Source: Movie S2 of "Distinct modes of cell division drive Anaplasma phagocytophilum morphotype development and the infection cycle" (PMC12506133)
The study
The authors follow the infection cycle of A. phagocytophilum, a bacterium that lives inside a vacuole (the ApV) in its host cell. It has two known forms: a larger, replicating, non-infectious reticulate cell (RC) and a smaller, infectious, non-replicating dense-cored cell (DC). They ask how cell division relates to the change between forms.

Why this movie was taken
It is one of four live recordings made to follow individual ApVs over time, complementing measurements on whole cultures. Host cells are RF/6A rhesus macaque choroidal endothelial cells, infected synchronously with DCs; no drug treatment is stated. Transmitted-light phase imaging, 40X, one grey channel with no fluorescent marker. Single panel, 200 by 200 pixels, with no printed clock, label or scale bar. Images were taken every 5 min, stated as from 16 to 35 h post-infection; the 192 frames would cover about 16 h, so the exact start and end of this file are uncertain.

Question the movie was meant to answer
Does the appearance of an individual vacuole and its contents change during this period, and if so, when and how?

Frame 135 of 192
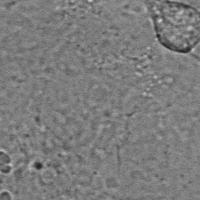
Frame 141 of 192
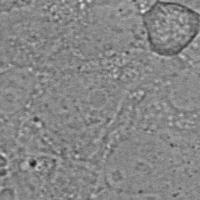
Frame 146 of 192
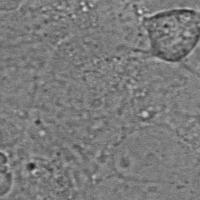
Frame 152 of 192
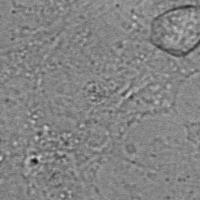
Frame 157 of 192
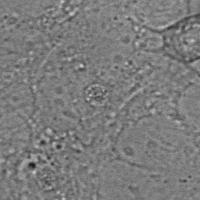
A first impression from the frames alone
One vacuole turns from optically even to granular in about half an hour without widening. Seen: the thin-rimmed disc is even in sharp views up to about frames 141-145, speckled at 146-148 and full of separate dark grains by 150-152, at the same width and position. Inference: this is too fast for multiplication to fill the vacuole, so bacteria already present probably became individually visible by condensing, shrinking or separating as fluid entered. Established knowledge: population studies place RC-to-DC conversion at about 24-32 h, which overlaps the probable infection age here. A switch this abrupt within one vacuole would suggest that its bacteria change together rather than one by one. The movie has no marker of bacterial form.

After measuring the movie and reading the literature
A smooth bacterial vacuole turns grainy within an hour
A vacuole of Anaplasma bacteria that looked smooth for about an hour and a half turned grainy in about 25–50 minutes at nearly constant width; the source paper shows this same vacuole and calls it the switch to the infectious form, but its own phase images show that a grainy look alone does not prove that switch.

In 2 of 7 vacuole-like discs measured in four movies, a smooth disc cleanly turned granular. The cause could not be tested: no movie carries a marker of bacterial form or a z-stack, and single bacteria cannot be followed.

The central disc of the main movie is the clearest case. For 95 minutes (frames 126-145) it was a pale ring around an interior with texture near 4, half that of nearby cytoplasm and close to image noise. Texture tripled between frames 145 and 150, 25 minutes; a fitted curve gives 52 minutes, with a dip at frame 148. Ring radius was 9.5 pixels before and 9.75 just after, then 11 at the end. All four quadrants were above the control median in every frame 150-158, against at most one before 146. That is compatible with a change across the vacuole, but does not show that each bacterium changed together.

The ring was as thin when smooth (3.25 px) as when granular (3.5), while artificially blurred granular frames gave 4.25-4.75. Simple defocus is therefore unlikely for this disc. The second clean case, disc 1 in Movie S4, changed at frames 60-63 but gave no clean focus result and began in one quadrant. Five other discs were ambiguous: one in the main movie, a larger ring in S4, two in S3, one in S1.

The source paper already shows the event. Fig. 3B marks this vacuole as holding reticulate cells to 26 h 40 min and dense-cored cells from 28 h 25 min, frame 150. Fig. 11 states that conversion occurs at the level of the individual vacuole and ends in an exclusively dense-cored population. The paper does not measure speed or width.

Conversion remains my leading explanation, at about 55%, because electron micrographs show packed pale cells and separated dark cells in different vacuoles. The paper's Fig. 7C weakens it. Vacuoles look granular in phase at 16 h, before conversion begins, and at 26 h with inhibitors. Grain alone is thus not proof of dense-cored cells, although those images may come from a stronger lens. A clearer lumen or separated bacteria, without change of form, would also fit the deepening rim and halo. Growth is too slow.

The nearest work after the source is Ehrlichia in macrophages, where the two forms occupy separate vacuoles. What is left as new is a measurement on one well-resolved vacuole with one repeat, and a caution about reading form from phase texture. The deciding experiment is a form reporter with z-stacks, aligned to each vacuole's own switch.

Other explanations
1) Lumen or optical change (fluid entry, separation of bacteria) without change of form, about 27%. For: rim contrast and halo deepen; granular vacuoles occur without DCs (Fig. 7C). Against: no widening at the switch. Untested; may accompany conversion.
2) Vacuole or its bacteria move in the axial direction, about 15%. For: texture and rim contrast rise together; 148 dips; moderate blur of granular frames reproduces low texture with rim height near the smooth value; S4 disc 1 gave no clean focus result (smooth FWHM 4.0-6.0, granular 3.5-4.5 with two failures at 14.25). Against: main-disc rim width; in S4 one granular and one smooth vacuole share frames 112-131, which excludes a movie-wide focus cause only.
3) Growth, about 2%: too fast and no widening at the switch. The paper's counts per vacuole rise over 10 h, median about 10 to 23 (Fig. 7D).
4) Cell-wide texture, drift or display, about 1%: control 8.0 to 8.9.

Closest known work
Nearest: PMC12506133 (source; opened): same vacuole, same event, vacuole-level conversion proposed. Left as new: only the measured speed (25-52 min), near-constant width, in-focus check on one disc, and the caution from Fig. 7C.
PMC3352939 (opened): Ehrlichia chaffeensis EM; in macrophages the two forms are in separate morulae, in tick cells 34% of cells have both in one morula. Fixed cells, no switch time.
PMC9765717 (opened): A. phagocytophilum in RF/6A, conversion between 24 and 32 h by population readout.
PMC7567582 (opened): Chlamydia reporters in single inclusions; EB production asynchronous.
PMC13293403 (opened): A. phagocytophilum release; no such switch in passages read.

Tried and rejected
Measurements against a general claim:
- Main second disc: sigmoid no better than a line (RSS 148 v 151), texture already 11-13 at 137-140, identity unsure before 141.
- S4 large ring: usually below control at 112-132, 11-15 at 138-147, but a spike of 18.2 at 133, return to 7.7-9.3 at 135-137, and loss of the small neighbouring ring near 133-135, so continuity is unproven. I had counted it in my first draft; withdrawn.
- S3 upper disc 2-5 then 5-8, second disc 4-9 throughout, within control spread; burst near 77.
- S1 disc: 5.9 to 18.9 over frames 29-45, gradual, already above control at the start.
- S4 disc 1: values of 6.5-9.8 at frames 44-50 with unstable rim fits; not below control when smooth; at 54-60 all four quadrants exceed the control median; at 61 one quadrant leads (14.0 v 4.0), all four high by 63; the sigmoid is broad (10-90% 22.9 frames; RSS 111 v 136).
- Main disc before 126: texture 4.5-6.8 with rim tracking unreliable (8-14 px), so the smooth stage is claimed only for 126-145, 95 min.
- Blur test on texture and rim height was not decisive; rim width was, for the main disc only.

